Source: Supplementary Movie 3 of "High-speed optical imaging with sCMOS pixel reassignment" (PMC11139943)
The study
The authors build sHAPR, in which a fibre bundle rearranges a small 2D microscope image into a thin strip so that an sCMOS camera can record it very fast; software then rebuilds the image. They test it on flowing cells, cardiomyocytes and neurons.

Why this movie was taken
It tests sHAPR on whole-cell activity in cultured cardiomyocytes made from human induced pluripotent stem cells (IMR-90 line), kept at 37 °C, not stimulated and beating spontaneously. Cells carry the calcium dye Fluo-4 (brighter when calcium rises); 100× objective. After a title card come three sequences of one region: brightfield of one excitation-contraction cycle; sHAPR fluorescence at 1 kHz over several cycles; slow-motion sHAPR playback of one cycle (label 0.01x, clock in ms), Gaussian-smoothed. Its colours show normalized F/F0 from 0 to 1: black, red, green, blue, cyan, magenta, yellow, white. sHAPR images have only 40 × 20 coarse pixels. Scale bars 10 µm.

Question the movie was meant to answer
How does the calcium signal change over time and across the imaged region during an excitation-contraction cycle?

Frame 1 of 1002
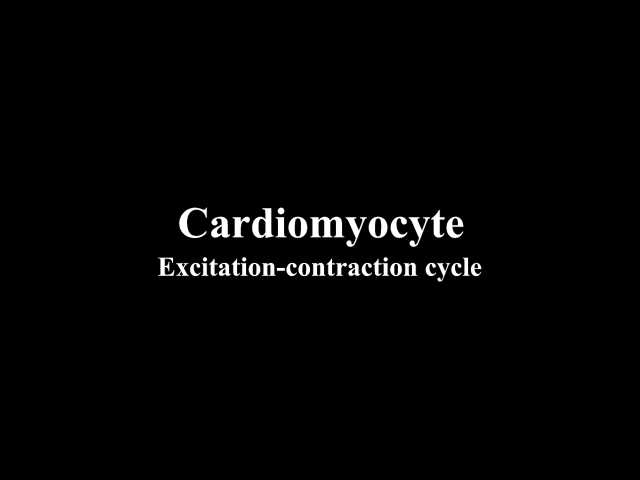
The system is a culture of human cardiomyocytes derived from induced pluripotent stem cells, which beat without a pacemaker electrode because their own membrane currents drift them to threshold. In such cells generally, each action potential opens L-type calcium channels, and the entering calcium triggers ryanodine receptors to release much more from the sarcoplasmic reticulum. Calcium binds troponin C, letting myosin pull on actin and shorten the sarcomeres. SERCA then pumps calcium back into the store while the sodium-calcium exchanger expels the rest, so the cell relaxes. Stem-cell-derived cardiomyocytes are usually immature, with few or no T-tubules, so release deep in the cell may lag release near the membrane.

Fluo-4 reports the free calcium in this loop, not voltage or force; brightfield will show the mechanical side. Recording at 1 kHz should resolve the upstroke, usually tens of milliseconds, and test whether calcium rises everywhere at once or spreads from one site. The coarse pixels can reveal regional delays, but probably not individual sparks.

No cell is visible yet: the frame is only a title card naming the cardiomyocyte and its excitation-contraction cycle, so the cells' calcium level, contractile state and beating rate remain unknown.

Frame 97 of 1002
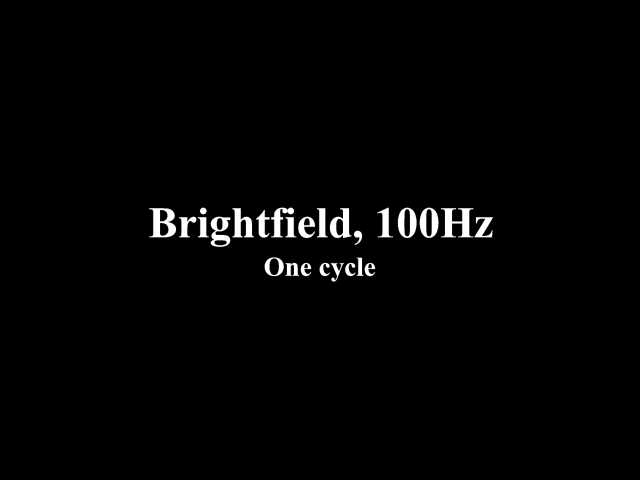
The cardiomyocytes are still out of view, so their state is unknown; a second title card announces one contraction cycle in brightfield at 100 Hz. That sequence will show the mechanical output of the loop, because unlabelled contrast comes from refraction at membranes, organelles and myofibrils, which shift when sarcomeres shorten.

One image every 10 ms should be fast enough to follow shortening and relaxation, which in stem-cell-derived cardiomyocytes usually take hundreds of milliseconds together. Movement alone will not reveal when calcium rose: in cardiac muscle generally, force lags calcium, since calcium must first bind troponin C and crossbridges must then cycle. A cell can also be pulled passively by a contracting neighbour, so displacement of one region need not mean that its own sarcomeres are active. The brightfield and Fluo-4 recordings are separate sequences, so the lag between calcium and motion probably cannot be read directly by comparing them.

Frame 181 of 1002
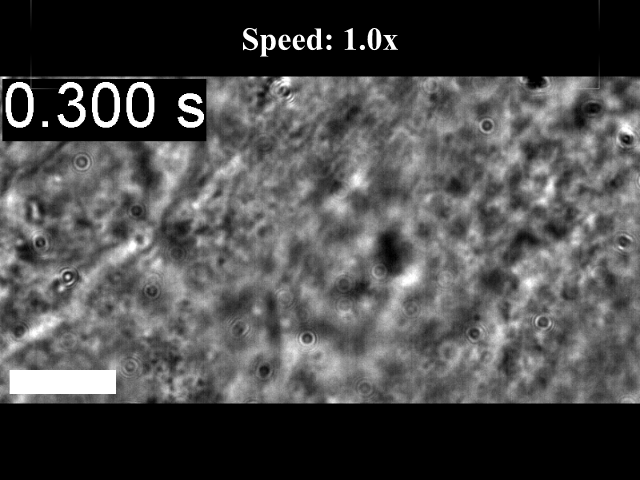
The cardiomyocytes are now in view 0.300 s into the brightfield cycle, but a single image after a title card cannot show whether they are shortening, relaxing or resting. The clock's zero is not tied to an electrical or calcium event, so it does not give the phase either.

The field spans about 60 × 30 µm and probably holds one spread cell or parts of a few in contact. Granular cytoplasm fills it, probably mitochondria, vesicles and myofibrils packed together. A long, oblique refractile band on one side may be a cell border or a myofibril bundle. If it is a border, gap junctions there could carry the action potential between neighbours, though nothing here shows coupling. Regular sarcomere striations are not clear, which fits the poorly aligned myofibrils common in immature cells but could also reflect focus. The ringed spots are probably out-of-focus dust rather than organelles; contraction should displace the granules and band relative to them.

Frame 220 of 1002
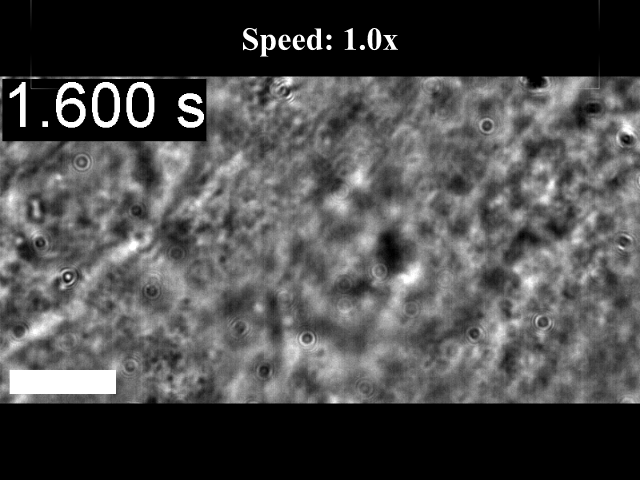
The cardiomyocytes complete one twitch and return toward rest, so the image at 0.300 s, whose phase was left open earlier, now reads as at or near rest. Motion starts between 0.4 and 0.5 s and peaks around 0.6-0.7 s, when cytoplasm across the whole field, on both sides of the oblique band, has been carried about 1-2 µm in much the same direction and the dark body has become rounder. The end with the band moves first: much of it is displaced by about 1.2 µm at 0.5 s, when the opposite end has moved only 0.3-0.4 µm, and it also starts back sooner. The ringed spots stay fixed, which rules out stage drift.

A shared direction suggests that much of this is a connected sheet being pulled by sarcomeres, some perhaps outside the view, so local active shortening cannot be separated from passive pulling. The changed texture probably also reflects thickening through focus.

More than half of the displacement is recovered by 1.0 s in most places; the rest creeps back to about 0.3 µm by 1.2 s and 0.1-0.2 µm by 1.6 s. This return probably reflects calcium removal by SERCA and the exchanger, crossbridge detachment and elastic recoil. During the quiet phase, the membrane is presumably drifting toward its next threshold.

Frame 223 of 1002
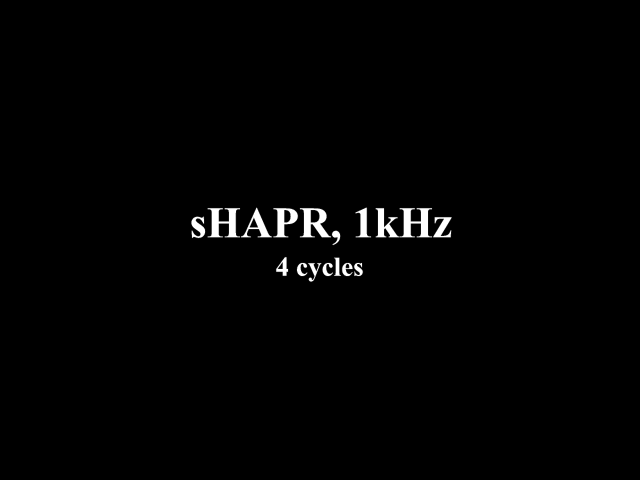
The cardiomyocytes are out of view again, so nothing new is learned about their state. The title card announces four cycles recorded by sHAPR at 1 kHz, which moves the evidence from the twitch to the Fluo-4 calcium signal that drives it.

Four consecutive beats can show what one twitch could not: whether the pacemaking membrane fires at even intervals, and whether each beat releases a similar amount of calcium. Equal peaks would suggest that SERCA refills the store fully between beats, while alternating large and small peaks would point to incomplete refilling or slow ryanodine receptor recovery.

The brightfield twitch adds a caution. The cell moved by a micrometre or more, about the width of one coarse pixel if the field is the same, so late changes in Fluo-4 may partly reflect dye-filled cytoplasm shifting or thickening. The early upstroke should suffer less, because calcium normally rises before much shortening.

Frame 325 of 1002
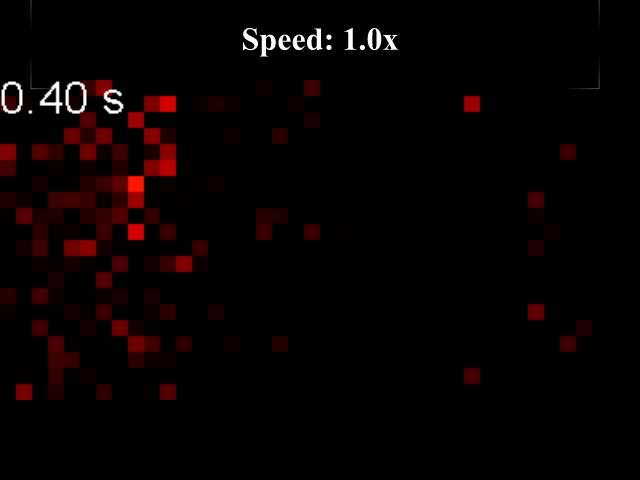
The cardiomyocytes appear to be at or near diastole: 0.40 s into the sHAPR recording, Fluo-4 lies in the lowest part of its scale almost everywhere, so little calcium is free in the cytosol. Low resting calcium is normally kept up by SERCA and the sodium-calcium exchanger, and leaves troponin C mostly unoccupied and the sarcomeres relaxed. Zero here is a normalized floor, not absence of calcium.

One end of the field is slightly but unevenly raised, while the middle is almost uniformly at the floor and only isolated pixels stand out at the far end. That end could be clearing calcium more slowly after a beat, or beginning the next release, and a single image cannot separate these. The patchiness is probably mostly noise, since dim pixels give unstable F/F0, so these spots should not be read as sparks. If the same end leads or lags in later beats, the regional difference is more likely to be real.

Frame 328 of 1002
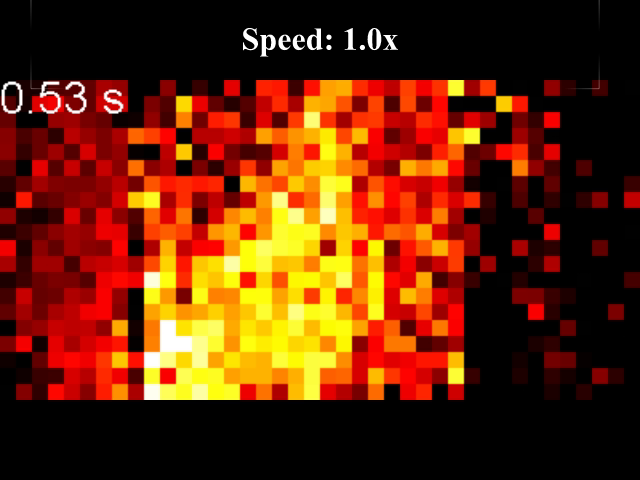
The cardiomyocytes have fired: Fluo-4 rises steeply across the middle of the field, so the cytosol is filling with calcium, presumably from L-type entry amplified by ryanodine-receptor release. Most of the rise is already present at 0.46 s, and calcium is higher still at 0.53 s, so the upstroke began after 0.40 s and lasted at least about 70 ms. That is slower than is typical of adult ventricular cells and fits release that spreads inward without T-tubules, though this probably reflects immaturity rather than proving it.

The response is uneven: an oblique central zone climbs most, its flank follows by 0.53 s, and the far end barely leaves the floor. Brightfield of the region showed granular, moving cytoplasm at both ends, so that end is unlikely to be empty if the two recordings are oriented alike; weak dye loading, a less active cell or weaker light collection is more plausible, and its straight edge could be partly a reconstruction effect. The end that was slightly raised earlier gains only modestly, so it is unlikely to have been the main site of release. Displayed images about 65 ms apart cannot distinguish a travelling wave from simultaneous release of unequal size.

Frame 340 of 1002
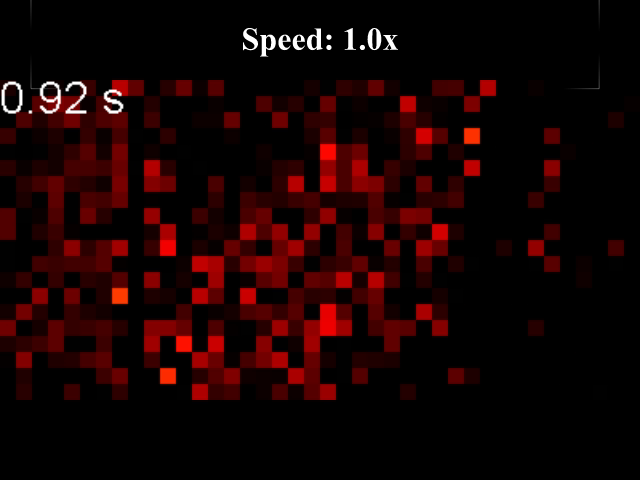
The cardiomyocytes are clearing their calcium transient: Fluo-4 falls across the responding cytoplasm from a high level at 0.53 s to a little over half by 0.66 s, is low by 0.79 s and lies near its floor by 0.92 s. The fall takes several times longer than the visible upstroke and slows toward the end. This fits release that has largely stopped while SERCA and the sodium-calcium exchanger remove calcium at a rate that drops with its concentration. Calcium unbinding from troponin and from the dye itself may prolong the tail.

The oblique central zone remains highest through 0.79 s but declines along with its flank, so a larger release there explains the pattern without locally slow pumps. The far end stays near the floor throughout, making a delayed release there unlikely; since cytoplasm was visible and moving there in brightfield, weak dye loading or a weak response is more plausible than an empty area. The opposite end showed a transient of its own, peaking at about a third of the central level, and is again only slightly raised, as at 0.40 s, which suggests a baseline offset or slow residual clearance rather than early firing.

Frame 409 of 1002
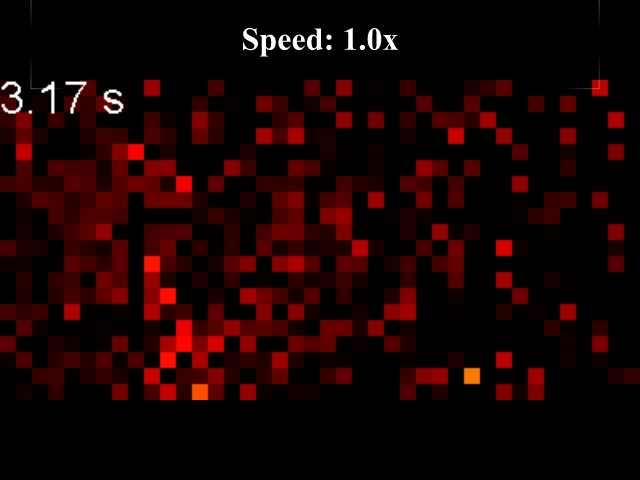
The cardiomyocytes spend most of this interval in diastole. Fluo-4 in the middle fades to its floor by about 1.2 s, some 0.75 s after the upstroke, so clearance has a tail beyond 0.92 s, as expected when SERCA and the exchanger slow at low calcium. The brightening at 1.25 s lasts one image and reaches most of the field, so it is flicker rather than residual calcium. The middle then stays at its floor through 3.10 s with no gradual rise, while the membrane presumably drifts toward threshold.

The end opposite the weak responder is patchily raised until about 1.65 s and flickers weakly afterward. It reached similar levels before the first beat, so an unstable baseline explains it better than slow calcium clearance.

At 3.17 s, calcium has left the floor across the middle, and the part of the oblique zone cut off by the field edge, which climbed most in the first beat, is highest again. This is probably the foot of a second upstroke, about 2.7 s after the first.

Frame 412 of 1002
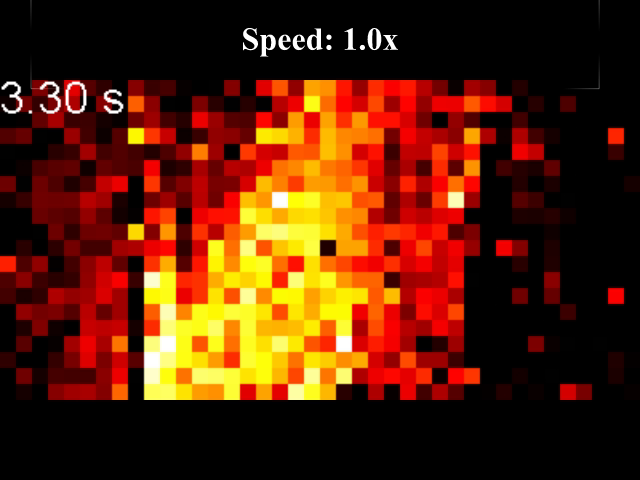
The cardiomyocytes have fired a second beat: the faint rise at 3.17 s grows into a steep climb across the middle by 3.23 s and is higher still in the oblique central zone at 3.30 s. Upstroke to upstroke takes about 2.76 s, or roughly 22 beats per minute, a slow intrinsic rhythm. The central peak is nearly as high as in the first beat, so the store has probably refilled in the pause.

The same oblique zone again rises most and the far end again stays near the floor, so this unevenness probably reflects lasting differences in release, cell thickness or dye loading. The flank toward the far end is already near its level at 3.23 s and gains little afterward, while the central zone keeps climbing. This argues against a slow wave moving outward into that flank, and suggests near-synchronous triggering with larger or longer release, or slower inward diffusion of calcium, in the centre. Faster spread between these images remains possible.

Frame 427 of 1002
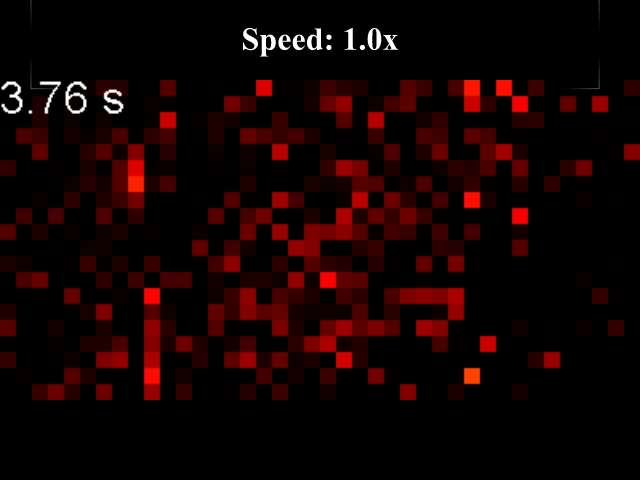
The cardiomyocytes clear their second calcium transient, with Fluo-4 falling from near its peak at 3.30 s to roughly half by 3.50 s, low by 3.70 s and close to the floor at 3.76 s. In the oblique zone the transient is about 0.3 s wide at half height, against 0.26 s in the first beat. That difference is no more than about one image interval, so SERCA and the exchanger probably work at a similar rate from beat to beat.

The oblique centre declines while the flank toward the far end holds near its level until about 3.43 s, leaving the two close together by 3.56 s; the first beat did not show this order. Calcium diffusing outward or longer release in the flank could explain it, but so could contraction shifting or thickening dye-filled cytoplasm there.

The decay is also uneven in time: most regions dim at 3.50 and 3.63 s, and the flank and weakly responding ends partly recover at 3.56 and 3.70 s. Calcium removal would not reverse in separate regions together, so field-wide flicker probably rides on the decay and lowers confidence in the regional order.

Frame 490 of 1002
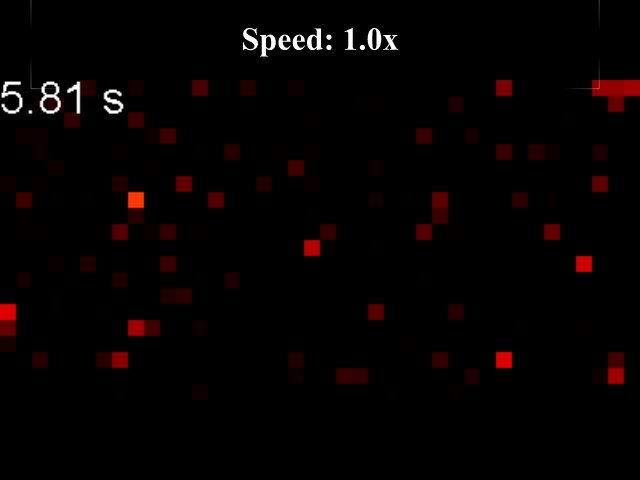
The cardiomyocytes rest in diastole throughout this interval, with no new calcium transient. Fluo-4 still lingers faintly in the middle at 3.76 s, is largely gone there by 4.09 s and stays near the floor, apart from weak scatter, through 5.81 s. A transient like the first two lasts long enough that one is unlikely to have been missed. Sarcoplasmic reticulum calcium uptake has probably kept the cytosol low while ryanodine receptors recover and the membrane drifts toward threshold, perhaps through HCN and exchanger currents, which this dye cannot show. If the 2.8 s interval holds, the next upstroke is due near 6.0 s.

The end opposite the weak responder flickers only faintly and lies lower on average than in the pause after the first beat, so its earlier raised level looks like a drifting, noisy baseline. Isolated bright pixels also appear at the weakly responding far end, favouring noise, although brief sparks cannot be excluded.

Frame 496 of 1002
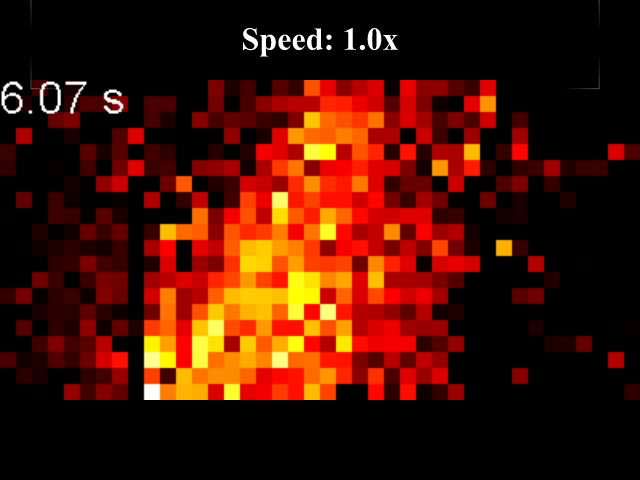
The cardiomyocytes have fired a third beat on schedule: Fluo-4 is at its floor at 5.87 s, partly raised by 5.94 s, and has made most of its climb by 6.01 s, with only modest further gain in the oblique centre by 6.07 s. Upstrokes have now come about 2.8 s apart twice, so the spontaneous pacemaking is steady. The peak is not: it is about a fifth lower in the oblique zone than in the first two beats, and the end opposite the weak responder reaches only about a quarter of its first-beat level. Smaller release is possible, but dye bleaching or a drifting baseline would look similar.

The partial rise at 5.94 s is informative because the oblique zone is already raised along its whole visible length, roughly 30 µm, within about 70 ms of rest. Calcium waves that spread by diffusion and store release travel at about 50-120 µm/s in other cardiac cells (PMC13754233, PMC9842683) and would need about 250-600 ms. This favours an action potential opening L-type channels across the membrane almost together, although delays of a few milliseconds remain hidden. The flank again rises less, while the far end stays near its floor.

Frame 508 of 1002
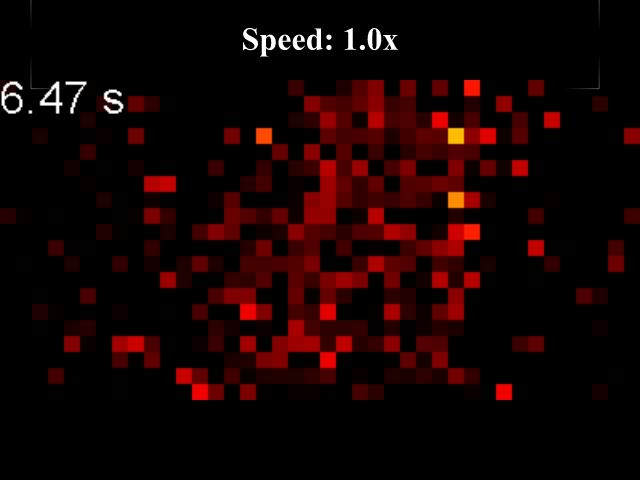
The cardiomyocytes clear their third calcium transient: Fluo-4 falls from high at 6.07 s to intermediate at 6.20 s, low by 6.34 s and near its floor by 6.47 s. This roughly 0.4 s decline closely matches the first beat although the peak was lower, so the balance between remaining release, SERCA uptake and sodium-calcium exchange appears stable. Two nearly equal peaks followed by a lower one do not look like alternating beats, although normalized display levels cannot prove equal calcium loads.

The oblique centre loses signal while the flank fluctuates without clear loss until 6.20 s; by 6.34 s the two are close. This resembles the second beat but not the first, and the flank's changes are about as large as the flicker, so the order is only suggestive. Calcium redistribution, longer release in the flank and contraction moving dye-filled cytoplasm all remain possible. The few bright pixels left beside the weakly responding end at 6.47 s probably mark a noisy or motion-sensitive border rather than local release.

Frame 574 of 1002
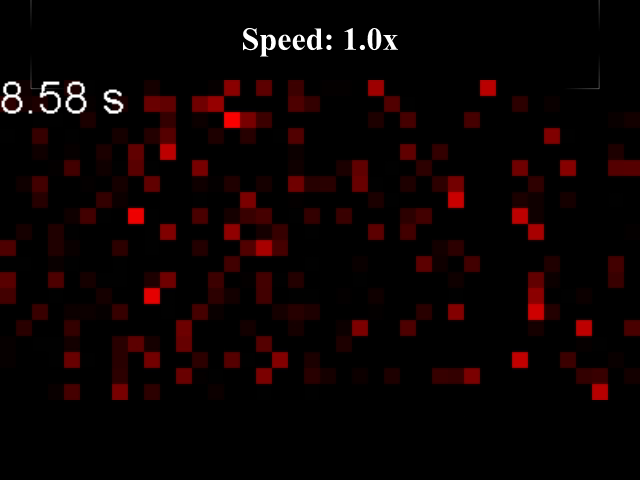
The cardiomyocytes finish clearing the third beat and then rest in diastole, with no new transient. The faint Fluo-4 left across the middle at 6.47 s is gone by 6.80 s, about 0.85 s after the upstroke. The second beat's tail ended on a similar schedule, so calcium removal by SERCA and the exchanger still looks steady.

The middle then stays at its floor through 8.58 s, with no progressive rise before the next beat, due near 8.7 s. Some pacemaking cells release small amounts of calcium late in diastole to help reach threshold. None is evident here, but this noise and normalized scale could hide it. The scatter thickening at the end opposite the weak responder at 8.58 s resembles earlier baseline flicker, so it is not evidence of early firing.

Bright pixels keep appearing in and beside the weakly responding end while the cells should be relaxed, which makes noise in dim pixels more likely there than the motion suggested earlier.

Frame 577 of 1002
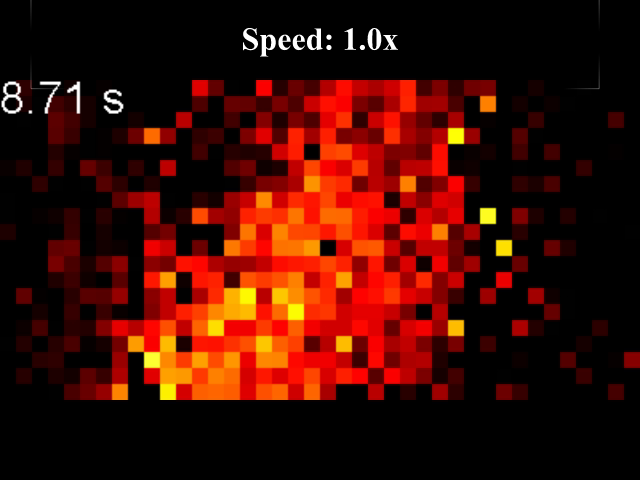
The cardiomyocytes have fired a fourth beat: Fluo-4 is at its floor across the middle at 8.65 s and steeply raised by 8.71 s. Four upstrokes now give three intervals of about 2.7-2.8 s, equal within the roughly 65 ms image spacing, so the pacemaking is regular across these beats. The middle showed no ramp up to 8.65 s, and the scatter opposite the weak responder had thinned by then, confirming it was flicker rather than early firing.

The oblique zone and its flank leave rest within the same step, again favouring membrane-triggered release over a slow calcium wave. One part of the oblique zone is brighter than the rest, which could mean a slight lead or simply a larger response. A few pixels bordering the weak responder are brighter than at rest; noise is probable, but a thin cell edge with low baseline fluorescence could give real, exaggerated F/F0 changes there.

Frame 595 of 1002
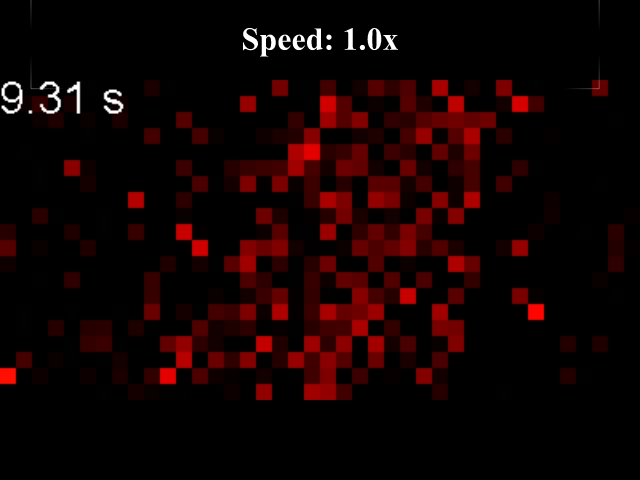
The cardiomyocytes finish their fourth calcium release and clear it on the same schedule as before. Fluo-4 is near its peak at 8.78-8.84 s, slightly lower at 8.91 s and intermediate at 8.98 s, then falls to low at 9.11 s and near its floor at 9.24 s. That is about 0.55 s from upstroke to near rest, as in the third beat, so the balance of release, SERCA uptake and sodium-calcium exchange stays stable across four beats. The oblique zone's peak stays about a fifth below the first two beats, like the third, and the end opposite the weak responder barely rises. A lasting step down fits dye bleaching, baseline drift or a smaller release better than beat-to-beat alternation.

The part of the oblique zone that was brightest at 8.71 s is still brightest at 8.84 s, so a larger response there fits better than a brief lead alone. The oblique zone loses slightly more signal first, and the faint remainder at 9.24-9.31 s lies mostly toward the flank, but flicker leaves this order uncertain.

Bright pixels bordering the weak responder change position between images, which favours noise over the thin-edge response suggested earlier.

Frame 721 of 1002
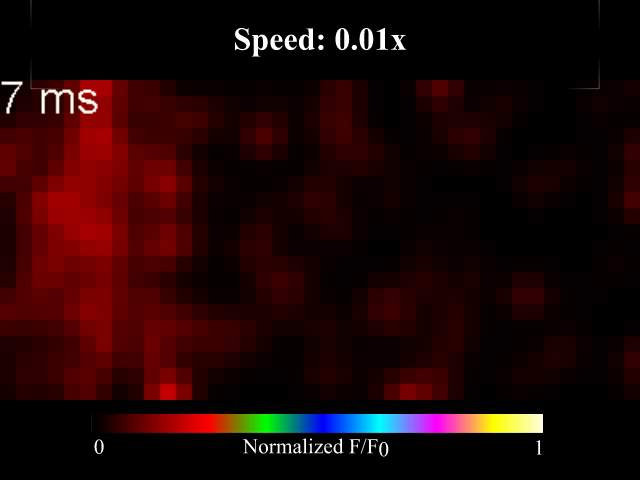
The cardiomyocytes are at or near diastole at the start of this slowed cycle. Fluo-4 stays low across the middle at both 1 and 7 ms, so the main calcium release has not visibly begun. One end is weakly raised while the opposite end shows only scattered spots. This closely resembles 0.40 s, so the sequence may come from just before the first upstroke, though the clock does not confirm it.

The raised end stays raised as a whole, but its brightest patches change within 6 ms. Calcium sparks in cardiac cells typically last tens of milliseconds, so smoothed noise on a regional baseline offset explains the patches better than early release.

The title promises propagation, which remains untested. An action potential in such cultures commonly travels about 100 µm or more per millisecond, crossing this field within one image. A delay of many milliseconds would therefore more likely reflect slower local release or inward calcium spread.

